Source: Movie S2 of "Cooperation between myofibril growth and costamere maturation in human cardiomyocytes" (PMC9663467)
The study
The authors use cardiomyocytes derived from human induced pluripotent stem cells (WTC line with mEGFP-tagged ACTN2) to follow myofibrils and costameres (muscle-specific cell-matrix adhesions), and also grow the cells on polyacrylamide gels of 10 or 40 kPa.

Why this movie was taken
It illustrates traction force microscopy, done 48 h after seeding. Fluorescent beads in the gel were filmed under a single cell and their movement was converted by software into a computed map of contractile force. This is not a direct image of the cell. Colour represents force, but no colour bar, units or scale bar are visible. The white line (probably the cell outline) and the arrows (probably force vectors) are not labelled. The gel stiffness for this cell is not stated. Single panel, printed clock in seconds, 52 frames from 0.00 to 2.55 s, about 0.05 s apart (the methods give 18 frames per second).

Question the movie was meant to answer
Where, when and in what direction does a single cardiomyocyte exert force on its gel?

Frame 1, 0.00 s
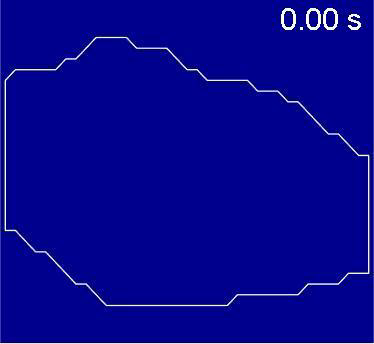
A single human iPSC-derived cardiomyocyte sits on a soft polyacrylamide gel, to which it is coupled by costameres. In cardiomyocytes generally, an action potential opens L-type calcium channels, the sarcoplasmic reticulum releases more calcium, and calcium binding to troponin lets myosin pull on actin; iPSC-derived cells use the same L-type entry and store release (PMC3069979). Sarcomeres in series shorten along each myofibril, with α-actinin-2 (ACTN2) crosslinking actin at the Z-discs. Integrin- and vinculin-containing costameres pass that pull through the membrane to the matrix, so the gel should be drawn inward beneath the cell. When calcium is pumped away, the sarcomeres relax and the elastic gel recoils. The experiment asks where, when and in what direction this pull reaches the gel, by converting bead movement into force.

At 0.00 s the cell shows no measurable contractile force: the map is uniform at what is presumably its lowest value, inside and outside the probable cell outline, and no force arrows appear. The cell is probably in diastole, between beats. This frame may also be the zero-displacement reference, in which case any steady resting tension would be subtracted and "zero" would mean only no added pull. The stepped outline is a padded mask on the computational grid, and the map appears stretched across the cell. In the companion ACTN2 film (Movie S4), apparently of the same cell, the cell is strongly elongated, about 2.4 times longer than wide, and tapers at both ends; "wider" and "narrower" end below name the ends of the outline only.

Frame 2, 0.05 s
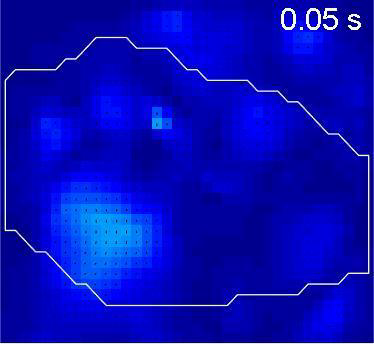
The cell is still at rest. A broad patch of low force has appeared beneath its wider end, near one margin, with tiny, roughly parallel arrows running across the cell's long axis. If cross-bridges were loading myofibrils there, the pull would have to be balanced by an opposed pull elsewhere, and none appears. In the companion bead film of the same recording (Movie S1), the beads beneath both ends have not measurably moved, so the patch is probably a bead-tracking error rather than early systole.

Fainter patches also lie outside the probable cell outline, where no costameres pull. Together with the patch and the small isolated spots inside the cell, they set the noise floor of the map, and show that errors can be broad as well as pinpoint.

This background flicker, absent at 0.00 s, strengthens the view that the first frame was the zero-displacement reference, so its uniform zero was not in itself evidence of diastole. The still beads are better evidence that the cell is resting between beats.

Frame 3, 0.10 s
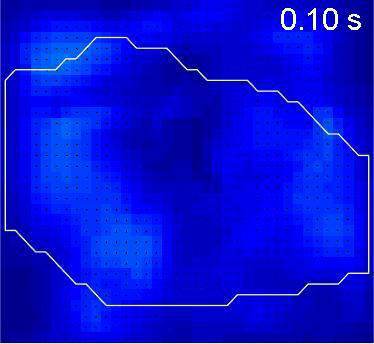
The cell has just begun to contract, although the map barely shows it. In the companion bead film, the gel beneath the two ends has started to move inward by nearly equal and opposite amounts, while beads beside the cell stay almost still. Such a balanced pair is what the first loaded cross-bridges should produce. In the map it corresponds to the weak signal that now lies beneath both ends, with the middle of the cell quieter, roughly where a contracting cell would load the costameres at the ends of its myofibrils.

The low-force patch beneath the wider end has weakened and spread rather than strengthened, which fits an error at 0.05 s. The arrows are too short to show two inward-pointing sets, and a patch straddling the margin and reaching outside the cell is about as strong as the signal beneath the ends, so the map alone could not tell this early pull from noise.

Both ends move together within this 0.05 s step, as expected if an action potential triggers calcium release throughout the cell, though calcium is not measured here.

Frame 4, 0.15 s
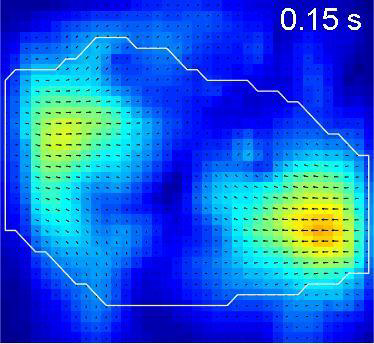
The cell's beat now rises steeply: within one 0.05 s step, it pulls both ends of the gel strongly inward along its long axis. Force appears near the wider and narrower ends, with arrows pointing toward each other. This is the opposed pair that force balance requires, and it rises well above the flicker outside the cell. In other single iPSC-derived cardiomyocytes, gel displacement and traction are also greatest toward the ends (PMC5884520).

The peak looks sharper at the narrower end and spread over a broader strip at the wider one. The companion bead film shows nearly equal displacement at the two ends, so this difference does not show that one end pulls harder.

The quiet middle need not be inactive: sarcomeres there can shorten while their opposed pulls cancel, leaving little net force on the gel. In the companion ACTN2 film, striated myofibrils run along the long axis and converge on both tips, which explains why the net pull emerges there.

The patch at 0.05 s, whose arrows ran mostly across this axis, was probably noise, whereas the weak signal at both ends at 0.10 s was the foot of this beat.

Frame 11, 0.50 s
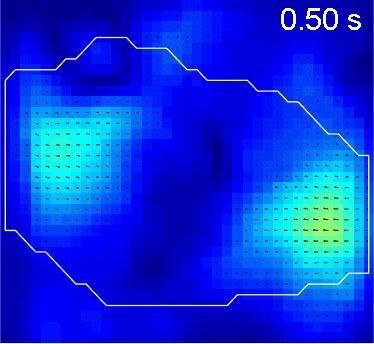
The cell has passed peak systole and is about halfway through relaxing. Its inward pull rose from the weak start at 0.10 s to a maximum at about 0.25 s, fell quickly at first, then more slowly, leaving opposed pulls of roughly half the peak at both ends at 0.50 s. In cardiomyocytes generally, SERCA and the sodium-calcium exchanger lower calcium, cross-bridges detach and sarcomeres lengthen; working SERCA has been shown in iPSC-derived cells (PMC3069979). That gradual process probably explains why decay outlasts the rise, with the stretched gel aiding recoil.

Both ends rise and decay together, and the loaded regions stay in place, so the costameres probably hold their grip rather than slip.

The narrower end's maximum overstates its pull: it is block-shaped, with no comparable jump at the other end to balance it, and in the companion bead film the two ends are displaced almost equally at that moment. Tracking or computation error probably inflates it, so the ends share the load about evenly.

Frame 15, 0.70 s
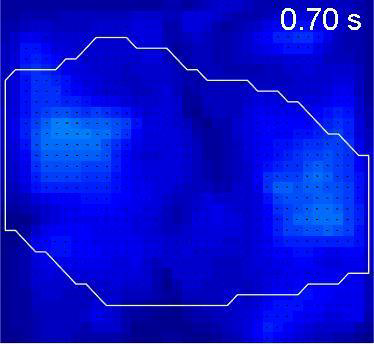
The cell is well into relaxation: its pull fades at both ends together until about a quarter of the peak remains at 0.70 s. On the map this remnant is faint, only modestly above the patches outside the outline, but it is a real coordinated pull: in the companion bead film the gel beneath both ends is still drawn inward by nearly equal amounts. Polyacrylamide is nearly elastic, so the slow decline probably reflects the cell's own pace: calcium leaving troponin and the remaining cross-bridges letting go. In iPSC-derived cardiomyocytes generally, immature calcium handling can prolong this phase.

The last force lingers in the same two end regions, which further supports costameres holding rather than slipping.

A compact spot on the margin near the narrower end at 0.65 s is probably a bead-tracking error, since it lasts one frame, points across the beat axis and has no matching opposed pull.

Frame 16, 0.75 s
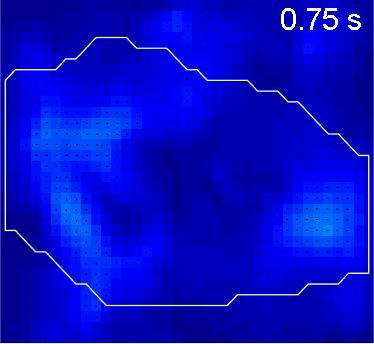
The cell keeps relaxing, with a small residual pull still opposed at both ends. Peak force on the map is about the same as at 0.70 s, but the companion bead film shows the gel recoiling further by nearly a fifth at both ends over this 0.05 s step, so the apparent pause is measurement scatter. About a fifth of the peak displacement remains, where the beat loaded the gel: probably a few remaining cross-bridges, or gel that has not fully recoiled.

The pattern within each end is less trustworthy. The narrower end's force has become more compact, while the wider end's patch has thinned and gained a streak running to the nearby margin and slightly beyond it, where no costameres should pull. Costameres are unlikely to reorganise in 0.05 s, and another faint patch straddles the opposite margin. These shape changes therefore probably reflect bead-tracking error, now comparable to the residual force, rather than adhesions shifting or a new contraction.

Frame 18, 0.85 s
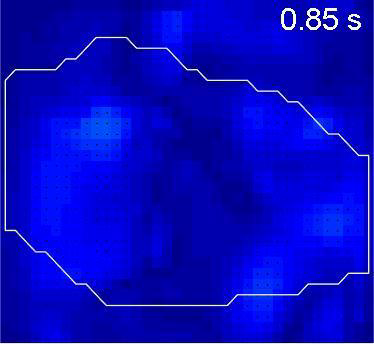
The cell is near the end of its relaxation: by 0.85 s its added pull on the map is down to about the level of bead-tracking error, roughly 0.6 s after the peak. The companion bead film still shows a coordinated inward displacement at both ends, a little over a tenth of the peak and falling smoothly, so a few cross-bridges are probably still attached or the gel has a little left to recoil. The faint, broad haze beneath the wider end may be the map's trace of it.

On the map, nearly all of the narrower end's remaining force seems to go in one step by 0.80 s, while the wider end briefly keeps two compact spots that by 0.85 s have given way to a single spot elsewhere in that end. Since the beads beneath the two ends recoil together without such a jump, the sudden loss and the shifting spots are probably noise, as are the new patches straddling the cell's margins.

If the frame at 0.00 s was the reference, any steady resting tension remains invisible.

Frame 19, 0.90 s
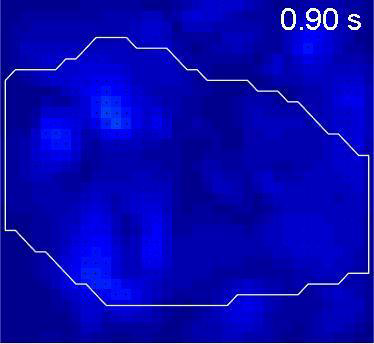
The cell has almost reached diastole, and its remaining pull is now too small for this map to show. The narrower end has lost its last faint patches and is almost uniformly quiet, while the wider end keeps only small, weak spots. With no opposing pull on the map, these spots are probably bead-tracking error rather than a local contraction. The companion bead film, which is more sensitive, still shows both ends of the gel drawn inward by less than a tenth of the peak and still recoiling.

Relaxation therefore tapers off gradually rather than stopping where the map goes dark. In cardiomyocytes generally, as calcium falls to its resting level tropomyosin again blocks myosin's access to actin, and sarcomeres stay long until the next action potential. A slow tail like this would fit the last cross-bridges detaching as calcium returns to rest, though calcium is not measured here and slow gel recoil would look similar.

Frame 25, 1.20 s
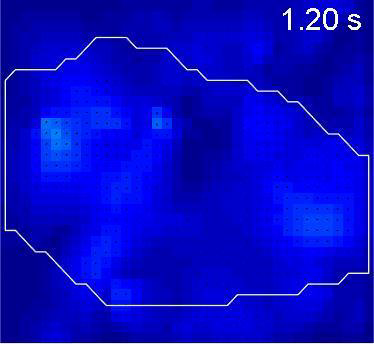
The cell finishes relaxing by about 1.05 s, rests until 1.15 s and starts a second beat at 1.20 s. In that last 0.05 s step, weak force appears beneath both ends while the middle stays quiet, as in the first beat. The arrows are too short to confirm inward pull, but in the companion bead film the gel beneath both ends, still until then, moves inward by nearly equal amounts. A new action potential has probably triggered calcium release, about 1.10 s after the first onset.

During the rest the beads return to within about 1% of their starting positions, so the beat left no lasting deformation, and the gel at 0.00 s was itself in its diastolic state.

A broad patch beneath the wider end flared at 0.95 s, was gone by 1.00 s, and returned weaker and reshaped at 1.10 s. Its arrows ran mostly across the beat axis, with no comparable opposing pull. Spontaneous local calcium release could activate a few sarcomeres, but their forces should still balance and would hardly vanish within 0.05 s, so bead-tracking error is likelier. The flicker outside the outline therefore underestimated the noise beneath the wider end.

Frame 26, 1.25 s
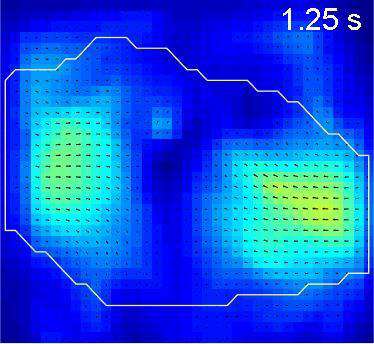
The cell's second beat now rises steeply: within this 0.05 s step, force climbs at both ends, with arrows pointing inward toward the quiet middle along the long axis. The faint patches at 1.20 s lay within these same regions and were the foot of this contraction, as calcium began to engage cross-bridges. The onsets at 0.10 and 1.20 s and the steep rises at 0.15 and 1.25 s both give an interval of about 1.10 s. By the printed clock that is roughly 55 beats per minute; if the camera really ran at the 18 frames per second in the methods, it would be nearer 49. One interval cannot show regularity or whether the beating is spontaneous.

The cell reloads the same two ends, which suggests that its main costameres and myofibril axis persist between beats. The narrower end again has the higher local peak, but balance concerns total force, not peak, and the beads beneath the two ends are displaced by similar amounts.

Weak force spilling past the outline probably reflects gel deformation spreading beyond the adhesions and blur in the force calculation, rather than costameres there.

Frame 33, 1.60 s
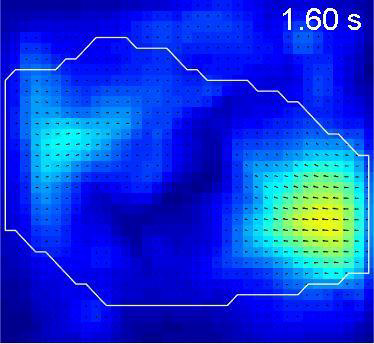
The cell has passed the peak of its second beat and is relaxing. Force climbs steeply to a broad maximum around 1.35–1.40 s, then has clearly fallen by 1.50 s, so the build-up again outpaces the decline. In the companion bead film the peak displacement matches that of the first beat, and half of it is gone by 1.60 s, about 0.25 s after the maximum, as in the first beat. The same two ends carry the load, still pulling toward a quiet middle, which further supports stable costameres.

The narrower end dips on the map at 1.35 s, when the opposite end is at its strongest and nearby arrows swing off-axis. The beads beneath that end are then at their greatest displacement and still move straight along the beat axis, so the dip is a tracking or computation error rather than a change in pull.

By 1.60 s the map gives the wider end only a weak pull while the narrower end stays strong and even edges up from 1.55 s. The cell's forces must balance, and the beads show both ends relaxing by about the same amount, so the wider end has not let go first; the map probably misjudges the local forces.

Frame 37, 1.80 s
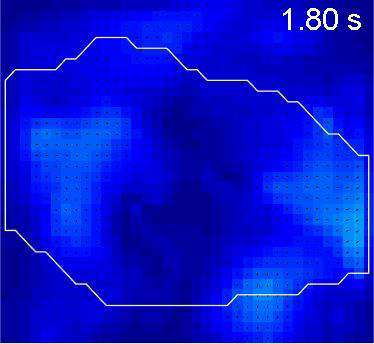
The cell is in the later relaxation of its second beat, and by 1.80 s about a quarter of the peak displacement is left at both ends in the companion bead film. On the map the wider end strengthens briefly at 1.65 s as the narrower end eases, and by 1.70 s the narrower end has dropped sharply and the two ends pull about equally. The beads beneath both ends recoil smoothly through these steps, so the swings and the imbalance at 1.60 s are measurement scatter rather than the ends taking turns.

From 1.75 s the remaining force is weak, and many arrows run across the beat axis, so the pattern within each end is partly bead-tracking error. That is likelier still for the new spot straddling the margin near the narrower end at 1.80 s, which reaches outside the cell and has no clear opposing pull.

About 0.55 s after its steep rise, this beat has decayed about as far as the first had at 0.70 s. Similar timing suggests that calcium removal and cross-bridge detachment proceed at a similar pace in both beats, though neither is measured here.

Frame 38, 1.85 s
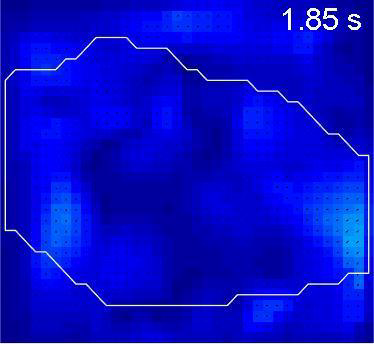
The cell is still relaxing from its second beat: the loaded area shrinks at both ends while a residual pull of about a fifth of the peak remains. At the wider end, the broad patch collapses to one compact region. At the narrower end, force withdraws toward the cell's tip, but its peak there seems to hold. The two remnants face each other along the beat axis, and in the companion bead film both ends are still drawn inward, so a real late tail underlies them, with a few cross-bridges still attached or the gel not fully recoiled.

The beads near the narrower end's tip keep recoiling over this step, like those elsewhere. The sustained compact peak there is therefore probably scatter in the force calculation near the edge of the map, not evidence of stronger anchorage at the tip, and the shrinking patches do not mean that adhesions are shifting.

The spot straddling the margin has largely faded, leaving a weaker remnant outside the cell, and new patches appear beyond the opposite margin. This supports bead-tracking error there.

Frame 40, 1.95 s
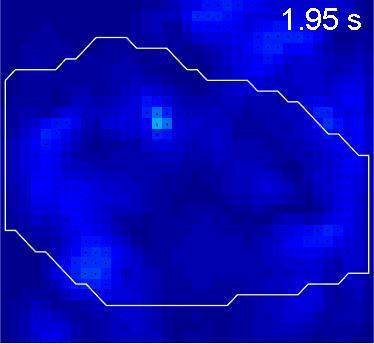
The cell is completing the relaxation of its second beat, with only a small pull left. On the map, an opposed pull persists at 1.90 s, then most of it disappears within one step, leaving faint patches at both ends by 1.95 s. The companion bead film shows no such sudden release: both ends of the gel recoil gradually, and a little over a tenth of the peak displacement is still there at 1.95 s. The abrupt loss probably means that bead motion has fallen below what the force calculation can follow, rather than that the last cross-bridges let go at once.

The first beat's force also seemed to vanish from the narrower end in one step while its beads recoiled smoothly, so this is a limit of the map in both beats. The loaded areas, which shrank at 1.85 s, had broadened again at 1.90 s, so those changes of shape were probably scatter.

The compact spot in the wider half at 1.95 s covers only a few grid squares and has no comparable opposing pull, so it is probably bead-tracking error rather than a local contraction.

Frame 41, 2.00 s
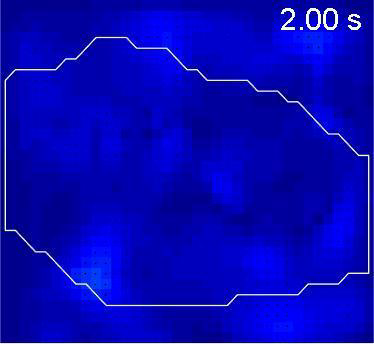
The cell is almost back in diastole by 2.00 s, and the map no longer shows a coordinated pull between its ends. The narrower end's faint remnant has sunk to a haze, and most of the wider end has gone quiet. Beneath this, the companion bead film still shows about a tenth of the peak displacement, inward at both ends and fading. The compact spot in the wider half vanished in one step, which supports reading it as bead-tracking error: a real local contraction would probably not disappear so completely in 0.05 s.

One weak patch persists at the wider end's margin. It reaches slightly past the outline, has no clear opposing pull and is little stronger than patches outside the cell, so noise is likelier than a local residue of relaxation.

The map goes quiet about 0.75 s after the steep rise, as it did at 0.90 s in the first beat, and the bead tails are of similar size at those times, so the two relaxations take similar times. This fits elastic recoil with costameres still holding their sites. If the 1.10 s interval repeats, the next steep rise should come near 2.35 s.

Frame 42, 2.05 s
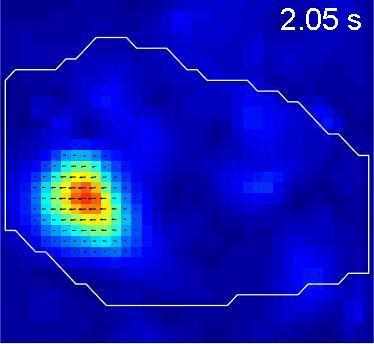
The cell is finishing its relaxation, even though strong force has suddenly appeared beneath its wider end within one 0.05 s step. A third beat would load both ends, as the first two did, but the narrower end stays quiet and nothing elsewhere balances this single smooth peak. It also comes about 0.30 s before the expected beat. Its arrows run along the long axis but point outward toward the nearby margin, opposite to a contractile pull.

A spontaneous local calcium release could shorten a few sarcomeres, but these would pull inward from both sides and drag the gel with them. In the companion bead film the beads beneath this spot show no such movement: the gel there keeps only the small, fading inward displacement left from the second beat. The force is therefore a bead-tracking or computation error, not a contraction.

Such errors can look as intense as a beat, so opposed pulls at both ends are better evidence of contraction than strength alone. The weak patch at the wider end's margin has gone, supporting my reading of noise.

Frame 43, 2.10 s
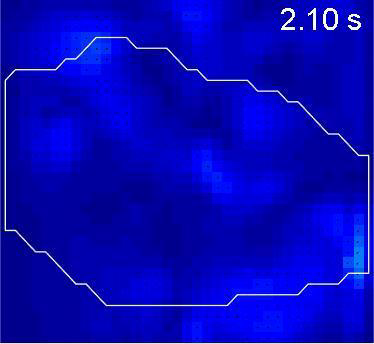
The cell is still in diastole: the strong force beneath its wider end has vanished completely within one step, leaving that region among the quietest in the map. In both beats, force took several hundred milliseconds to fall from comparable strength, as expected when calcium must be cleared and cross-bridges must detach. A local contraction ending within 0.05 s, without an opposing pull, is therefore very unlikely, which strongly supports the bead-tracking error I suggested at 2.05 s. Elastic gel can recoil quickly, but only as fast as the sarcomeres release it.

Weak patches now straddle the margin of the wider end, line the narrower end's edge and lie outside the cell. The narrower-end strip is the strongest, but it is thin, continues past the outline and has no clear facing partner, so it is probably noise too rather than the foot of a third beat.

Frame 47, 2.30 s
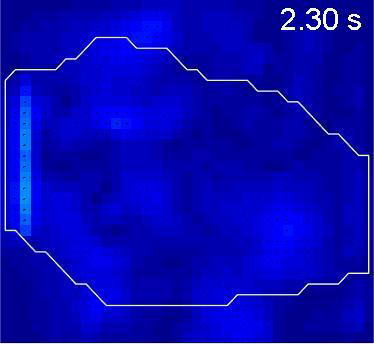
The cell rests in diastole until about 2.25 s and is probably starting a third beat at 2.30 s, although the map does not yet show it. In the companion bead film, the gel lies still from about 2.15 s, then both ends move inward by nearly equal amounts in the step to 2.30 s, much as at the foot of the second beat. The map shows only faint haze beneath the narrower end and, along the wider end's margin, a strip one grid square wide. The beats loaded broader regions at both ends, so the strip is probably a tracking or computation error rather than the shape of the first pull.

A compact force flares in the narrower half at 2.20 s, with arrows along the beat axis, but it sits further in than the beat's usual anchorage. The broad patch then beneath the wider end has arrows mostly across that axis, so the two do not form a contractile pair, and the beads beneath both ends are at rest. A weaker patch remains near the flare at 2.25 s and is gone by 2.30 s. Bead-tracking error is therefore likelier than spontaneous local calcium release.

The start at 2.30 s comes 1.10 s after the one at 1.20 s.

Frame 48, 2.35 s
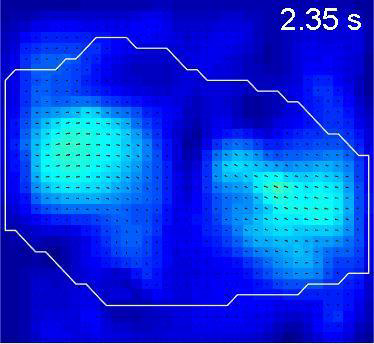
The cell's third beat now rises steeply: within this 0.05 s step, strong force appears at both ends, with arrows along the long axis that face inward across a quiet middle. It follows the small inward gel movement at 2.30 s and arrives when predicted, giving two successive intervals of about 1.10 s, to within roughly one frame. The rhythm is therefore regular over three beats. Dispersed iPSC-derived cardiomyocytes beat spontaneously with rhythmic whole-cell calcium transients (PMC3069979), but external pacing would look the same here.

The cell loads broadly the same regions again, supporting costameres and myofibrils that persist between beats. Local peaks are now similar at the two ends, as the nearly equal bead displacements would suggest.

The strip at 2.30 s has vanished and its site beside the margin is now nearly quiet, which supports an error in the strip itself. A weaker extension in the wider half has arrows across the beat axis; it may reflect obliquely pulling myofibrils, sideways bulging of the gel or tracking error.

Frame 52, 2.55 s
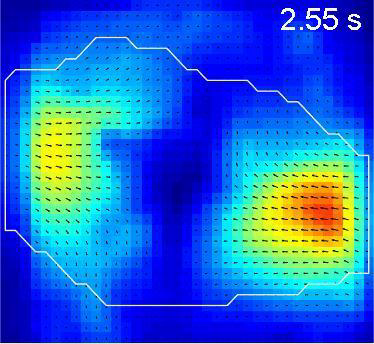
The cell has just passed the peak of its third beat. Inward pull builds steeply to strong opposed forces by 2.40 s, is greatest around 2.45–2.50 s, and has begun to ease at both ends by 2.55 s. In the companion bead film that easing is about a tenth at each end in one step, at the same stage as in the first two beats, so it is early relaxation rather than scatter. Calcium-activated cross-bridges were probably near their greatest collective force just before. The peak displacement is roughly a tenth smaller than in the earlier beats, too few to show a trend.

The narrower end dips at 2.45 s, with its arrows swinging off-axis and a sharp-edged notch, while the wider end reaches its highest peak. A similar dip came at 1.35 s, also 0.10 s after the steep rise. The beads beneath that end move straight along the beat axis near their greatest displacement at both times, so the cell does not change its direction of pull; bead tracking for the map probably fails repeatedly when displacement is largest.

Across three beats, the cell pulls its two ends toward a quiet middle about every 1.10 s, supporting a stable myofibril axis and persistent costameres.

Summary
A single human iPSC-derived cardiomyocyte pulls rhythmically on its elastic gel. In cardiomyocytes generally, calcium release lets myosin shorten sarcomeres in series, costameres pass the pull to the matrix, and calcium removal allows relaxation; this movie shows only the computed force. The companion films help to read it: Movie S1 shows the bead motion of the same recording, and Movie S4, apparently of the same cell, shows ACTN2-striated myofibrils running along a strongly elongated cell and converging on both tips.

The map starts empty at 0.00 s, probably because that frame is the reference. The gel first moves inward at both ends at 0.10 s, force rises steeply at 0.15 s, peaks near 0.25 s, halves by 0.50 s and is lost in the map's noise by about 0.90 s, although the beads reach rest only at about 1.05 s. A second beat starts at 1.20 s, rises steeply at 1.25 s, peaks around 1.35–1.40 s and leaves the map quiet by 2.00 s, with the beads at rest by about 2.15 s. A third starts at 2.30 s, peaks around 2.45–2.50 s and has begun to ease when recording stops at 2.55 s.

The same two ends load each time and the beads return to within about 1% of the peak displacement between beats, suggesting persistent myofibrils and costameres on an elastically recoiling gel. Isolated flares without an opposing pull, notably at 2.05 s, have no matching bead movement and are errors of the map.

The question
The cell exerts force mainly beneath its two ends, with a quiet middle, and pulls inward along its long axis. It does so in three beats with steep rises at 0.15, 1.25 and 2.35 s, about 1.10 s apart by the printed clock (about 1.2 s if the camera ran at 18 frames per second). The opposed arrows at 1.25 and 2.55 s show place and direction best; 0.70 s shows the fading pull and 2.00 s shows near-rest.

The movie answers where, when and in what direction clearly at the whole-cell scale, but only partly overall. It gives no readable force values, cannot resolve individual costameres or myofibrils, appears stretched across the cell, and would hide steady resting tension if 0.00 s is the reference. Weak forces, including each beat's foot and tail, are lost in tracking noise.

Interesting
First, the cell builds force within about 0.15 s but needs about 0.25 s to lose half of it and about 0.8 s to lose it all, in both complete beats. Slow calcium removal or cross-bridge detachment could limit relaxation. I am confident of the asymmetry, not the cause; simultaneous calcium imaging, with and without SERCA inhibition, would test it.

Second, the two ends share the load almost equally. The narrower end of the outline usually shows the higher local peak on the map, but the bead displacements at the two ends rise and fall together and differ little, so its higher peak is probably partly a product of the force calculation. Integrating force at each end and imaging vinculin with ACTN2 would show whether the adhesions also match.

Third, arrows tilt away from the main axis at the flanks of the loaded regions. The beads beside the cell do move slightly outward at the peak of the beat, roughly a tenth as far as the ends move inward, so some of the tilt is real. Gel squeezed toward the middle probably bulges sideways, or the cell widens as it shortens; a myofibril anchored at the flank should instead pull inward. Confidence is moderate; filming beads at several depths with ACTN2-labelled myofibrils could separate these.

